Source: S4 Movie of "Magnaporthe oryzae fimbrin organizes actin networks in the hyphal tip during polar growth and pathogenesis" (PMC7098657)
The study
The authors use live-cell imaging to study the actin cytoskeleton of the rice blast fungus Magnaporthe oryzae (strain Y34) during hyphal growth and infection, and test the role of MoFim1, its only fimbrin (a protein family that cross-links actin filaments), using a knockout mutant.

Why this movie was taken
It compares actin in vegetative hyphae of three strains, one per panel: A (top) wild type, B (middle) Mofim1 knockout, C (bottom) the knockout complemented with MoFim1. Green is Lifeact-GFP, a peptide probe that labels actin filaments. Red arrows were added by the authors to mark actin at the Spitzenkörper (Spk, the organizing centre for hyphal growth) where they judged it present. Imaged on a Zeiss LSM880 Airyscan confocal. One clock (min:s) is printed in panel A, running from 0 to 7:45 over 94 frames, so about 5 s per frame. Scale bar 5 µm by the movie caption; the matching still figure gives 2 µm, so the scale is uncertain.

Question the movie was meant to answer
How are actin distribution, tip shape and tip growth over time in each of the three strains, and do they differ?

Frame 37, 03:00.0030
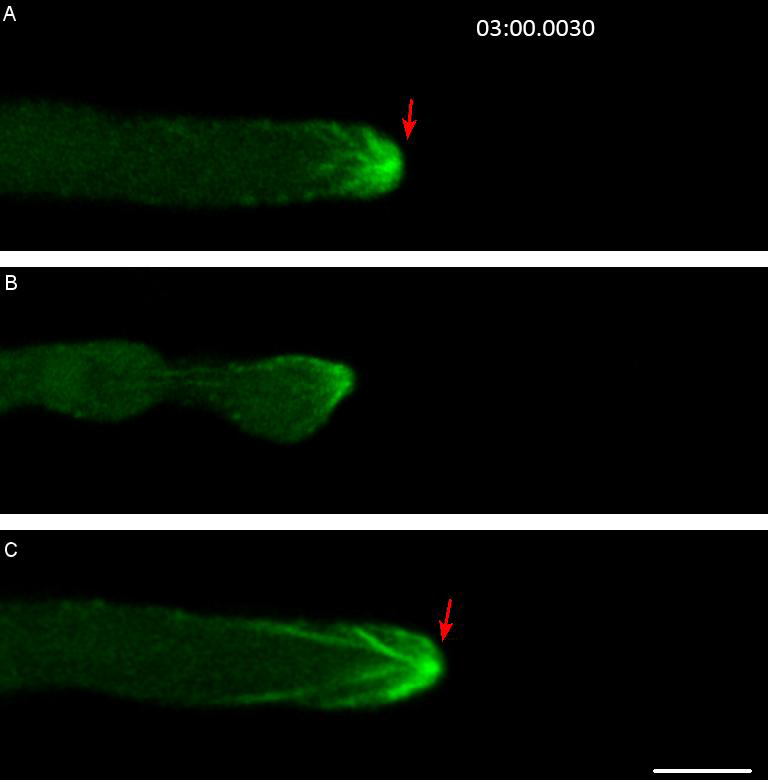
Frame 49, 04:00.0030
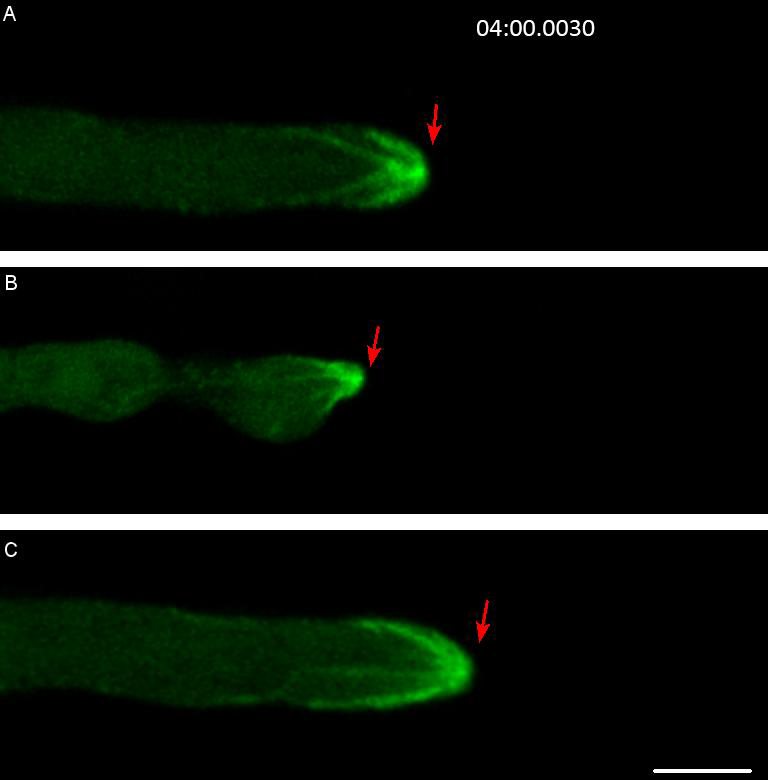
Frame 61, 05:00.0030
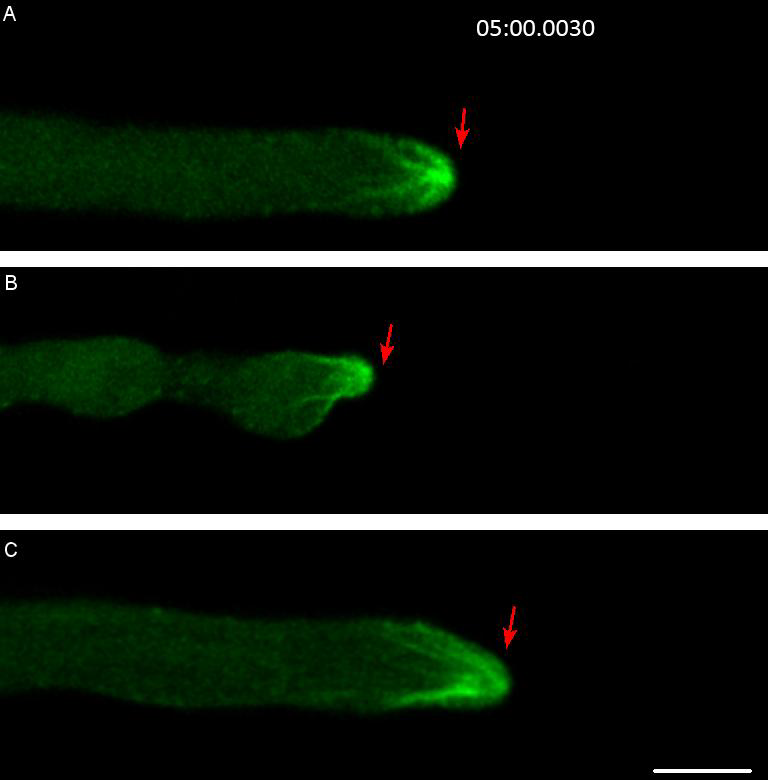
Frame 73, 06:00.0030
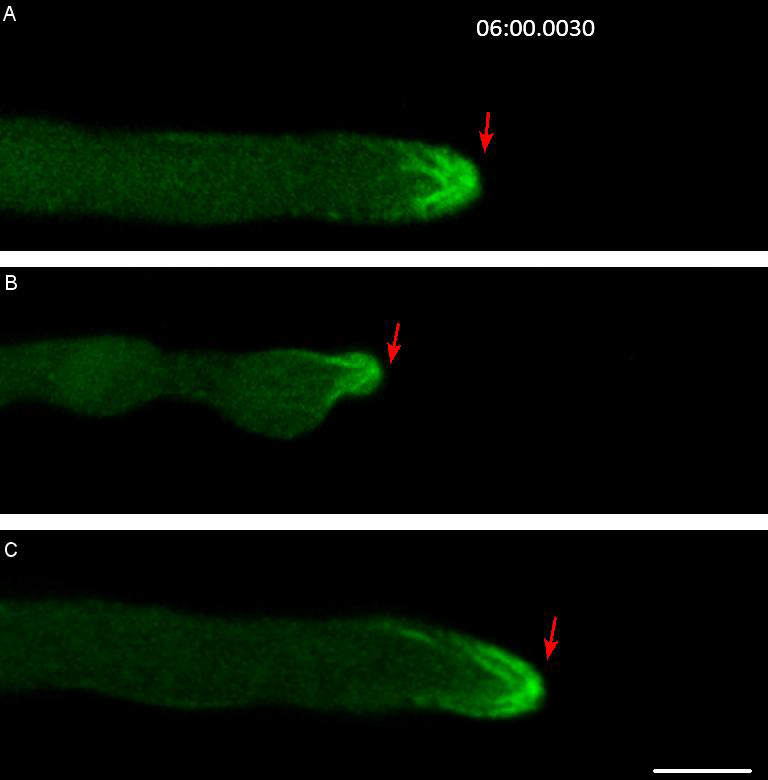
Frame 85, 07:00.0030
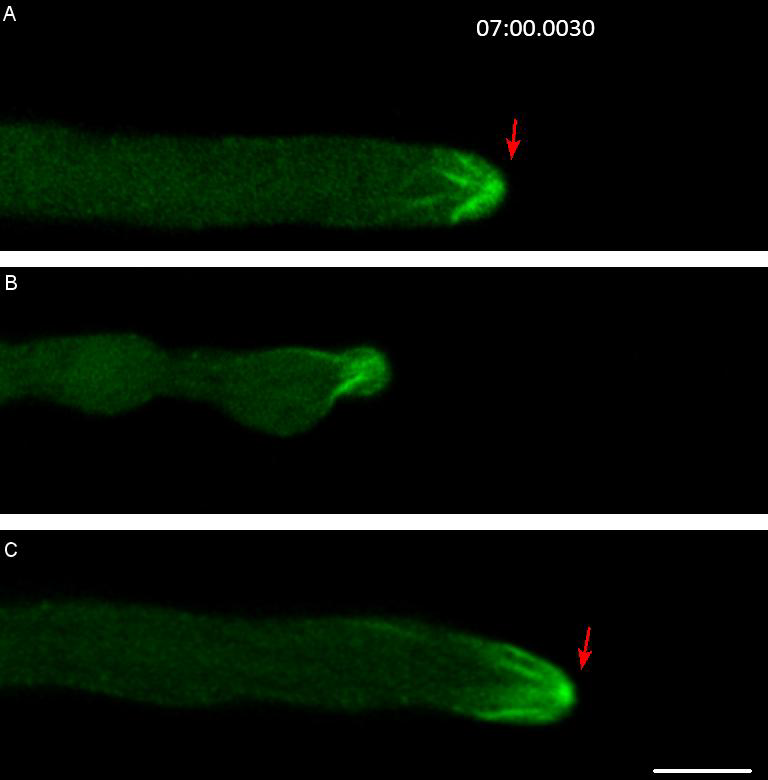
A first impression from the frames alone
Two competing actin bundles replace the single focus, one comes to dominate, and the tip veers: possibly an aborted apical branch. At about 4:25-4:50 two bright bundles, one on each side, end behind the apex without forming one terminal spot. By 5:00-5:15 one is clearly stronger, the tip tapers toward that side, and a single off-axis focus is re-established by 5:35. In other filamentous fungi, apical branching is preceded by slowing and loss of the Spitzenkörper and followed by two new ones. This sequence resembles that with only one winner. If so, the veering reflects winner-takes-all competition between polarity sites. The notes describe flank bundles and veering but not this possibility. The opposite bundle strengthens again after 5:20, so simple steering by the brighter bundle is not supported.

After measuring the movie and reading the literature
Tip actin spot dims once, growth recovers
In one rescued rice-blast hypha the bright actin spot at the growing tip dimmed for about a minute just after a slowdown, and the tip regained its speed before the spot came back; two competing growth points were not shown.

First, the limits: this is one event in one hypha in one plane. No z-stack, vesicle marker or polarity marker exists for it, so the cause is untested.

A growing hypha carries a bright actin spot just behind its apex, with cables fanning back. The first reader saw this spot give way to two side bundles in the complemented strain, saw one bundle win, and suggested an aborted apical branch. The dimming is real in the pixels; the interpretation is not supported.

In panel C the apex/flank ratio falls from about 1.3 to about 0.7, and is below 1 in 12 of the 14 frames 51-64. Apical signal drops 21% while the rear is unchanged. The authors' arrow stays on throughout.

The bundles are not a replacement. Paired ridges occur in more than half of all frames in both wild type and this hypha, though they are enriched during the loss; no frame has two maxima close to the apex. A wall-following test found double peaks in only 15% of frames 50-62, although added spots were found in 10 of 11. Against my reading, the same test gave double peaks in 9 of 15 frames just before the loss; by eye these are a flank bundle plus one focus. The tip did not widen.

The order of events is mixed. A first bend began near frame 34 with one focus visible, fell back during the pause, and the larger bend came during the loss. Growth slowed by about 60% to frame 48, then the focus dimmed. Speed recovered by about frame 60, before the focus did. Lower-bundle dominance occurred twice, once with the focus intact, and tends to follow heading. The apical centroid leans toward the first bend but away from it during the loss.

I favour a single growth site with a pause and transient actin dispersal (0.55). Tilt out of focus is the main rival (0.25): the tip edge softened slightly and outer slices in Fig 2C lack the spot. Two competing sites get 0.1.

The paper passages I read do not describe this. Fig 3E plots Spk actin as present 100% of the time in this strain, and the 05:00 still falls within the dimming. Neurospora papers already report formin loss with a pause and later turns, and Spitzenkoerper loss, splitting and aborted branches. All that is left as new is that, in this hypha, speed recovered before the spot. S1 showed no repeat; S7, S6 and S5 could not be scored. It is a modest new case of a known kind.

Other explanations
1. Aborted apical branch / winner-takes-all between polarity sites (the reader's). For: slowing, focus loss and re-formed focus are in the right order; double wall-band peaks cluster just before the loss (9 of 15 frames 36-50); paired ridges are enriched during it. Against: one peak only at 6 and 12 px behind the tip; double wall-band peaks in only 15% of frames 50-62 (19% elsewhere), while two added spots were detected in 10 of 11 frames (one brightness and one spacing tested); no widening (37.2, 38.1, 36.8 px); a first bend before the loss. Actin-poor or out-of-plane sites are not excluded. About 0.1.
2. Focal-plane or tilt artefact. For: single plane; softer tip edge in frames 50-58 (8.8 px against 7.6 before, 7.0 after); outer z-slices in Fig 2C lack the Spk; width 60 px back falls from 84.4 to 81.2, though it stays low afterwards (79.8). An apparent slow-then-fast tip could also be tilt. Against: width near the tip and rear intensity unchanged, bundles sharp in the same frames. About 0.25.
3. Growth-coupled actin cycling (actin high when slow). For: focus-speed r about -0.5 in C and -0.3 to -0.4 in WT panel A. Against: +0.28 in WT S1; one cycle only. About 0.08 as main cause.
4. Stage drift or splice: no jump in frame differences, rear contour level in C, upper-edge x-shift within about 4 px, lower-edge estimate noisy, up to 13 px. About 0.02.

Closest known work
Nearest: PMC3265482 (opened; Neurospora). Formin BNI-1 clusters on one side of the apex precede Spk displacement and tip reorientation; apical BNI-1 transiently disappears while extension pauses at lateral-branch initiation, and growth then resumes with turns. Same: pause, loss, return, turn. Differs: formin marker, a lateral branch formed, minutes scale. Left as new: only the order in one M. oryzae hypha, where speed recovered before the Lifeact focus did.
PMC3365027 (opened; Neurospora coronin): occasional Spk disappearance with CRN-1-GFP; in the crn-1 deletion the Lifeact core and FM4-64 Spk vanish together, growth slows, the tip rounds, the Spk sometimes splits and incipient branches abort. This is the known form of the reader's idea. Differs: mutant; here the tip stays tapered.
PMC12704382 (opened; Botrytis vesicles): Spk and crescent modes both sustain elongation; transitions within a hypha were not captured.
PMC4860496 (opened; A. nidulans): actin cables cycle; high Lifeact reduces actin dynamics.
PMC6613077, PMC4371639: search listing only. PMC4673053: not available.

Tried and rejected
Whole-dome lateral balance: within about 0.12, too noisy to show a winner; replaced by ridge brightness. Brightest-blob position: jumps between flanks once the focus is gone. Wall-band profile: finds added double spots but does not follow a single focus cleanly, and gives double peaks before the loss; used as weak evidence only. Apical centroid as steering signal: reverses sign in the loss; no longer relied on. Focus-speed coupling: sign differs between hyphae. Apex/flank ratio in S7: below 1 half the time, uninformative. Rear-contour drift: unusable in panel A. Absolute speed: bar is 97-99 px of disputed length, so pixels are used. Two paper ids were unavailable; the second was guessed and nothing is claimed from it.

